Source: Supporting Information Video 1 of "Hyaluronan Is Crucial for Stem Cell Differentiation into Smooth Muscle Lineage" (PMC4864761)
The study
The authors culture mouse embryonic stem cells on collagen IV in differentiation medium without leukemia inhibitory factor for up to 8 days, call the resulting cells esSMCs (embryonic stem cell-derived smooth muscle cells), and test what the extracellular sugar polymer hyaluronan does in this process.

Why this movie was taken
It is part of the basic functional description of the esSMCs, before the hyaluronan experiments. The text cites it for esSMCs exposed to KCl, a standard stimulus used to test smooth muscle cells. It is one greyscale transmitted-light view with a relief-like appearance; no fluorescent marker is visible or described. There are 206 frames of 352 by 288 pixels. The frames carry no clock, label or scale bar, and the available text gives no frame interval, magnification, KCl dose or time of addition, so it is not known whether any frames precede KCl. No untreated control is shown alongside.

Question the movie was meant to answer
How, if at all, do individual esSMCs respond to KCl in shape, spread area or position?

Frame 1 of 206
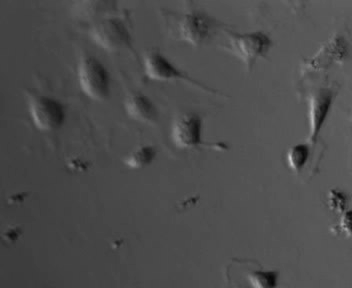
These esSMCs are single adherent cells, each able to pull on its attachments to the dish. In mature smooth muscle, raising extracellular potassium depolarizes the membrane without any receptor agonist and opens L-type calcium channels. The calcium that enters binds calmodulin and activates myosin light-chain kinase, so that myosin II pulls on actin filaments anchored at adhesions. The experiment asks whether stem cell-derived cells have assembled enough of this pathway to shorten or retract. A firmly anchored cell could raise tension with little shape change, while ordinary migration or osmotic shrinkage could also alter its outline.

At this moment most cells are attached and sparse, with free substrate to move across, and their shapes are mixed. Several have thick bodies with faint, thin margins; one near the centre of the group extends a long tapering process, and a wedge-shaped cell narrows to a tip beside a compact, rounded cell. Such processes suggest that cytoskeletal tension is balanced by adhesion, and they offer good places to look for retraction. The small granular clumps are probably dead cells or fragments. Because KCl may already be present, this is a starting reference rather than a proven resting state; the rounded cell cannot yet be called contracted.

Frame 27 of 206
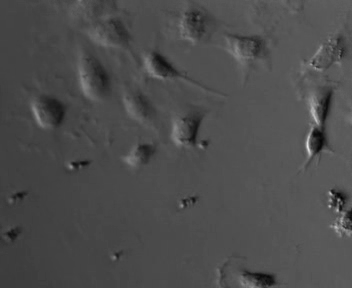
The esSMCs are remodelling individually, with local retraction and protrusion side by side rather than shared shortening. The blocky central cell progressively draws in its bulb-tipped process until the bulb lies almost against the body, while its opposite corner reaches outward. This fits actomyosin pulling on a weakening adhesion, as in tail retraction during migration.

The wedge-shaped cell's tapered end shortens and the compact neighbour shifts toward it. That neighbour then sends thin processes onto free substrate, so its early rounded shape was not a fixed contracted state. Traction through a contact could have drawn the two together, but the neighbour's own crawling would look similar.

The long tapering process keeps its length and several bodies look slightly flatter, as if spreading, while the cell at the lower edge shifts toward its broad, thin lamella. This mixture argues against a synchronous contraction so far. KCl-triggered calcium entry could contribute to the retractions, but ordinary motility explains them equally well.

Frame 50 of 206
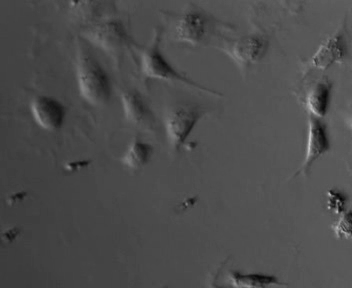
The esSMCs keep redistributing tension and adhesion cell by cell, and the linked pair shows this best. The lower, formerly compact cell spreads steadily into a long triangle, merging its thin processes into one leading point with a straight side, as expected when actin bundles are stretched between firm adhesions. Meanwhile its wedge-shaped partner loses its taper and becomes a short, blunt body, though the two still touch. Opposite changes in touching cells argue against a uniform response such as osmotic shrinkage; the shortened partner may be contracting, or simply losing its grip.

Elsewhere, the cell with the long tapering process grows a second process from the opposite side of its body, while the long one barely shortens. A granular cell near the upper edge withdraws its lower processes and rounds, and the lower-edge cell lengthens into a spindle as its body advances into its lamella. Several bodies hardly change. Turnover of protrusions and adhesions during ordinary motility probably explains most of this; any KCl contribution remains unresolved.

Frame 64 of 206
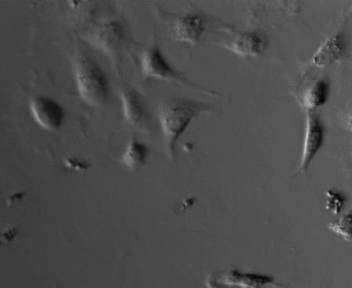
The esSMCs are still reshaping through local adhesion and traction, without a shared contraction. In the linked pair, the lower cell keeps its pointed far end anchored while its broad side corner is drawn in, turning the triangle into a slender spindle. Its other end follows the upper cell, which rounds further and spreads a thin veil away from their contact. The narrow bridge between them suggests that the upper cell's traction is stretching its partner, though the lower cell could also be polarizing on its own.

The blocky central cell flattens and extends a new tail past the small bulb, which stays put. At the start a visible stalk joined that bulb to the cell, so it is probably still the adherent tip of the old process, held to the dish while the body reshapes; a shed fragment remains possible because no stalk is clear now.

A granular cell near the upper edge loses its downward spike and shifts away from it, while the recently grown second process of the long-tapered cell withdraws. The lower-edge cell advances its folded lamella. Such mixed gains and losses fit motility better than synchronous KCl-driven shortening.

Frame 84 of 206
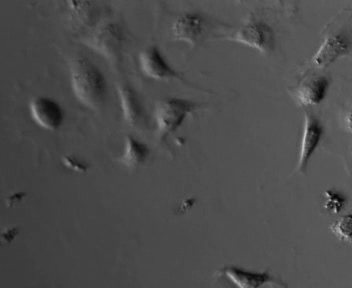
The esSMCs are still trading adhesions cell by cell. The linked pair is separating: the upper cell broadens its body and ruffled veil while the bridge to its partner thins to a faint strand. The lower cell keeps its spindle shape and far anchor with little further elongation, so the weakening contact, rather than its attachment to the dish, is probably giving way.

The blocky central cell retracts, drawing in its new tail and one side corner. The small bulb is pulled along toward the body, and a fine stalk joining the two becomes visible, so the bulb is tethered to the cell and its own hold on the dish is probably slipping.

The lower-edge cell withdraws its folded lamella early, then gathers into a thick wedge. Meanwhile a granular upper cell flattens, its curved lower edge suggesting a tensioned actin bundle between adhesions, and the upper-right cell spreads a thin lamella. Contractility is evident locally, but simultaneous spreading still argues against a uniform KCl contraction.

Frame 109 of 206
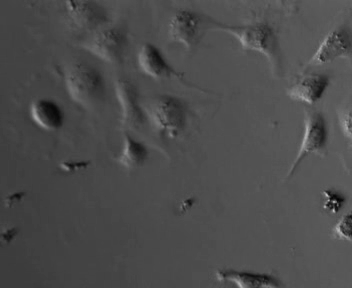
The esSMCs mostly respread over this interval, and the linked pair gives a small natural test of tension. Their strand is lost early, yet the lower cell does not recoil toward its far anchor. Its body widens and its near end spreads back toward the partner, nearly closing the gap, while its far end narrows into a slender, slightly longer tail that swings aside. The strand was therefore probably carrying little load by then, and the cell is polarizing itself, with Rac-driven actin assembly a likely source of the broad end. The partner flattens along a straight, probably tensioned edge.

The upper cell nearest the pair sends a broad new process toward them, and its older link to the granular neighbour is drawn into a narrower strand. The blocky central cell loses its corners and flattens into a disc whose margin meets the bulb. The lower-edge cell lengthens again after bunching up. The thick oval cell at the outer edge of the group has been drawing in so gradually that it looks still: its pointed corner is gone and its outline is about 15% smaller than at the start. A slow rise in tension or a slow loss of adhesion could explain this. Reversible, unsynchronized changes elsewhere favour motility over a shared KCl contraction.

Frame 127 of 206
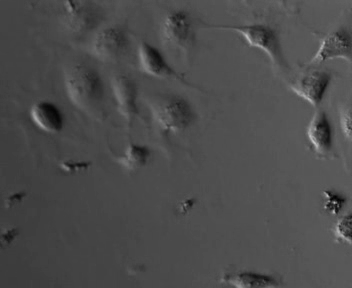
The lower cell of the linked pair gives the clearest retraction so far, and it looks like rear release during migration. Its front first rejoins the partner through a narrow neck while the slender tail holds; the tail then collapses abruptly, leaving a short stub that is absorbed as the body gathers into a compact oval. Such a slow-then-sudden sequence suggests that adhesion at the tip failed under stored tension, with myosin II and elastic recoil pulling the tail in. KCl-driven calcium entry could add to this, but a sustained shared stimulus would not readily explain why only this tail snaps.

Nearby, the upper cell's broad process reaches the pair's upper partner, while its strand to the granular neighbour thins further but persists. The upper-right cell's lower edge bows inward, probably actin tension between adhesions. The small wedge-shaped cell below the blocky central cell loses its upward spike and shrinks, whereas the central cell stays flat, its bulb no longer distinct from its margin. The oval cell is unchanged, so the responses remain unsynchronized.

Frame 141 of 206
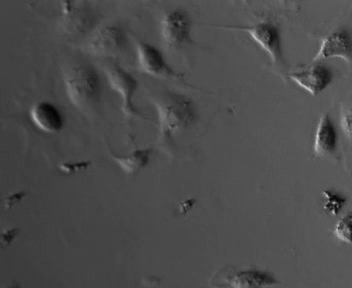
The linked pair finally breaks its contact, and the asymmetry is telling. The upper partner's lower corner springs back early and rounds inward, then stays withdrawn, while the lower cell's pointed end scarcely recoils. The rejoined neck was therefore probably under tension from the upper cell, with the lower cell held by its own adhesions. The lower cell then slowly narrows into a teardrop with a straight side, suggesting reorganized actin rather than continued collapse.

The upper partner next respreads into a wedge, its straight edges meeting the process from the upper cell, which is itself thinning. That cell's strand to the granular neighbour narrows and its base shifts away, so it is being drawn out at both ends.

Protrusion continues elsewhere: the small wedge-shaped cell regains a curved side process, the blocky central cell becomes more angular, and the lower-edge cell spreads a thin, rounded lamella. The oval cell does not respond. Fast release with slow respreading fits cycling adhesion and myosin tension; KCl could raise that tension, but no shared shortening appears.

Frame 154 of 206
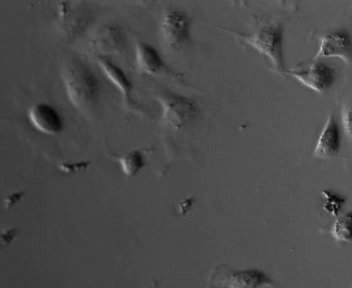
The esSMCs again trade tension for spreading, and the upper cell now reverses its recent thinning. Its compact body flattens gradually and broadens, and cytoplasm fills the base of the strand toward its granular neighbour, turning a wire-like process into a tapered arm. The opposite process stays in contact with the pair's upper partner, whose body shifts slightly away as its lower corner smooths, lengthening the shared point. A cell gaining area under pull has probably added actin-driven protrusion and new adhesions rather than contracted.

The pair's lower cell also respreads, from teardrop to triangle: its base widens on the side away from the partner while its tip narrows.

By contrast, the small wedge-shaped cell draws in its side process, quickest midway through, and gathers into a compact body with thin remnants, probably retraction fibres. The cell above it slims into a spindle with a longer, wavy tail. The oval cell stays still. Local myosin-driven retraction is plausible, but spreading elsewhere still leaves no shared KCl-like contraction.

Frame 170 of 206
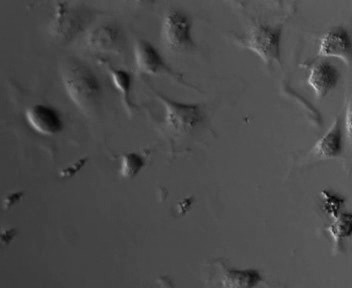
The upper partner of the linked pair loses its hold on the upper cell, and its recoil shows that the arm was under tension. Its pointed arm collapses early, leaving ragged remnants that are probably retraction fibres, and the body soon becomes compact and stays so. The upper cell's facing process barely recoils at first, so its own adhesions were probably holding it. Its opposite strand toward the granular neighbour also withdraws into a short, broad arm.

The spindle cell draws its upper end into a small body, leaving a thin, beaded process, while its lower tail persists. The pair's lower cell instead broadens its base and spreads a thin veil onto free substrate. The blocky central cell's upper edge becomes concave late, suggesting a tensioned actin bundle between adhesions.

The curved strand beside the pair appears too suddenly to count as a new process; it is probably drifting material. Several retractions now overlap, but continued spreading and the still oval cell argue against a uniform KCl contraction.

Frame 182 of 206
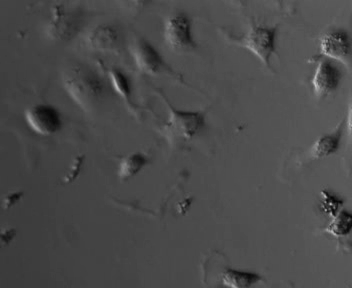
The esSMCs are turning stored tension into new polarity, with protrusion on one side of a cell accompanying narrowing on another. The pair's lower cell shifts its body into the thin veil it had spread, while its opposite end narrows into a tail still reaching the cell at the edge of view. That resembles front-led crawling against a held rear. Its former partner, compact after losing the upper cell, lengthens beneath its neighbour along a straight, probably tensioned side.

The upper cell gradually re-extends its arm toward the granular neighbour, while its lower margins curve inward around a forked tip, suggesting actin bundles pulling between adhesions. The blocky central cell draws in its lower fringe and its upper edge becomes more concave, but the lower-edge cell expands a rimmed lamella.

The curved strand sweeps past the cells, confirming that it is drifting material. The oval cell barely changes. Contractility remains local, so a KCl contribution cannot be separated from motility.

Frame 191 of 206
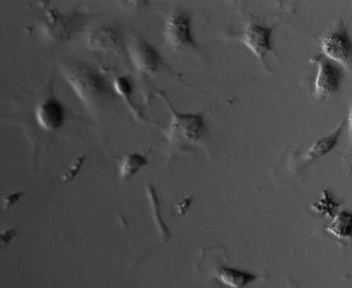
The oval cell now draws in quickly: within about ten frames its thick body turns from an oval into a smaller, nearly circular dome and starts to shift toward the neighbouring cells of the group. Fine lines radiating from it become clearer, probably retraction fibres left by a thin margin still holding the dish. Cortical myosin tension would explain this, whether from contraction, from partial loss of adhesion, or from rounding before division; no chromosomes or cleavage are visible to decide. This cell had looked quiet for most of the movie, so a still outline was never evidence that it lacked contractile machinery.

The spindle cell also gathers its body into a small bead, fastest late, while its lower tail persists, so the body shortens against a held adhesion. The upper cell narrows and its arm toward the granular neighbour thins again.

Yet the pair's lower cell elongates between its held tail and a broad, advancing veil, and the blocky central cell respreads its lower fringe. The lower-edge cell shifts its body toward its ruffling lamella. More cells are shortening, but the movie still cannot assign that to KCl.

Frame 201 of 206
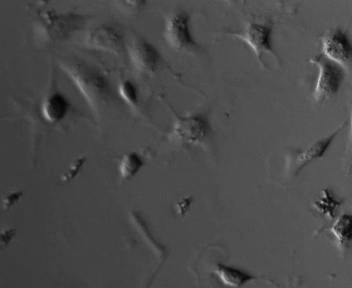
The rounded oval cell is now being pulled across its own anchors. Its dome, still compacting, moves steadily toward its nearest neighbour in the group, while the outer ends of the fine fibres behind it stay put and their bends are drawn after it. Tension on its remaining attachments is therefore probably unequal. In HeLa cells, retraction-fibre tips hold their place during rounding for division but slip when interphase cells are made to detach (PMC10165398), so held tips keep division possible here. No cleavage furrow appears, however.

The spindle cell's body moves down its tail, which thins until the cell is lemon-shaped; the tail's adhesion evidently outlasted the upper one. The small wedge-shaped cell also draws in its pointed side, leaving ragged remnants, and the granular cell at the right edge gathers, exposing a thin process that is probably a retraction fibre.

Meanwhile the blocky central cell loses its lower fringe but fills out its concave upper edge, and the lower-edge cell widens its rimmed lamella. The pair's lower cell still stretches from its held tail. Contractile machinery clearly works in individual cells, but without a KCl-free comparison these staggered retractions cannot be attributed to depolarization.

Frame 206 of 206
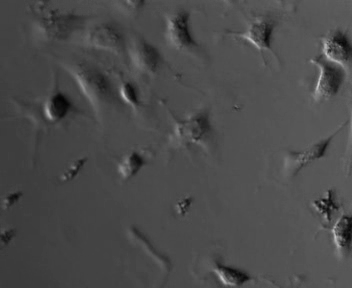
The esSMCs end the movie as they have behaved throughout, retracting and spreading out of step. The small wedge-shaped cell stays compact. Its thin side becomes uneven and ruffles, but the cell covers no more ground, so this is local edge activity rather than clear relaxation.

The pair's lower cell loses the thin outer rim of its veil, but its body widens behind a straighter front with its tail still held. It has probably consolidated the inner lamella on firmer adhesions. The lower-edge cell's rimmed lamella shrinks and fades, probably through faster actin turnover and retrograde flow. The granular cell at the right edge lengthens. The rounded oval cell creeps slightly further toward its nearest neighbour, becoming a little angular where fibres join it, again without a furrow.

These cells generate traction and recoil, which requires working contractile machinery. Whether KCl depolarization drives any of it remains undecided, because the movie shows no marked addition, calcium signal or untreated control.

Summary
These esSMCs move and change shape by balancing actin-driven spreading, myosin-based pulling and adhesion turnover, a mechanism inferred here from shape alone. Times are frame numbers because the interval is unknown.

From frames 1 to 64, the linked pair reshaped in opposite ways: the wedge-shaped upper cell rounded while its compact partner became a spindle. The blocky central cell drew in a bulb-tipped process, then spread and sent out new ones. The pair's strand was gone by 88 and contact was remade by about 116. The lower cell's tail then collapsed to a stub within a single frame (116–117), and the contact broke just as fast (128–129). Over 156–160 the upper partner lost its hold on the cell above and recoiled.

From 182 to 206, the pair's lower cell stretched between a held tail and an advancing veil, and the spindle cell shortened. The oval cell's outline had shrunk slowly by about 15% up to 109 and then recovered much of that by 170. From about 183 it rounded within some ten frames and was drawn toward its neighbours.

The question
The movie answers this partly. Individual esSMCs retract, round, spread and shift position, and these responses differ between cells. The clearest retractions are the tail collapse at 116–117, the recoils at 128–129 and 156–160, and the oval cell's rounding from 183. However, the pair's lower cell lengthened from 182 to 206 and the central cell stayed broadly spread. I saw no synchronous, sustained contraction, and after the first ten frames the total ground covered by cells showed no fall.

Whether KCl caused any of this is not answered. No addition is marked, no baseline is established and no untreated control is shown. In rat tail artery, high potassium gives a rapid rise in force followed by a lower sustained phase (PMC11959149), so an early response could precede frame 1. In isolated arteriolar muscle cells, KCl transiently raises adhesion as well as stiffness (PMC6305448), so tension could rise without shortening. Ordinary motility could explain most of what is seen, although KCl could have increased contractility in some cells.

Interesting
1. The oval cell rounds from 183 and moves while the outer ends of its fibres hold and their bends are pulled along. It could be contracting, entering mitosis or beginning to detach and die. I am confident of the rounding and movement but not their cause. A histone reporter, a death marker and longer imaging would separate these; a myosin or ROCK inhibitor would test its dependence on contractility.

2. Linked cells recoil unequally: the upper partner springs back at 129 and again by 160, while its neighbours barely move at first. Cells may pull on one another through contacts, with adhesion to the dish deciding which yields. I am moderately sure. Traction-force microscopy, laser cutting of a strand and cadherin staining could test this.

3. Some cells gather and respread repeatedly. The small wedge-shaped cell loses its spike by 127, extends a side process by 141, gathers by 154, flattens with a new pointed side by 182 and gathers again by 198. This might reflect pulses of RhoA or calcium, or simply motility. I am sure of the reversals but unsure of any rhythm. Calcium and RhoA reporters, imaged with and without KCl and an L-type channel blocker, would show whether signalling precedes each retraction.

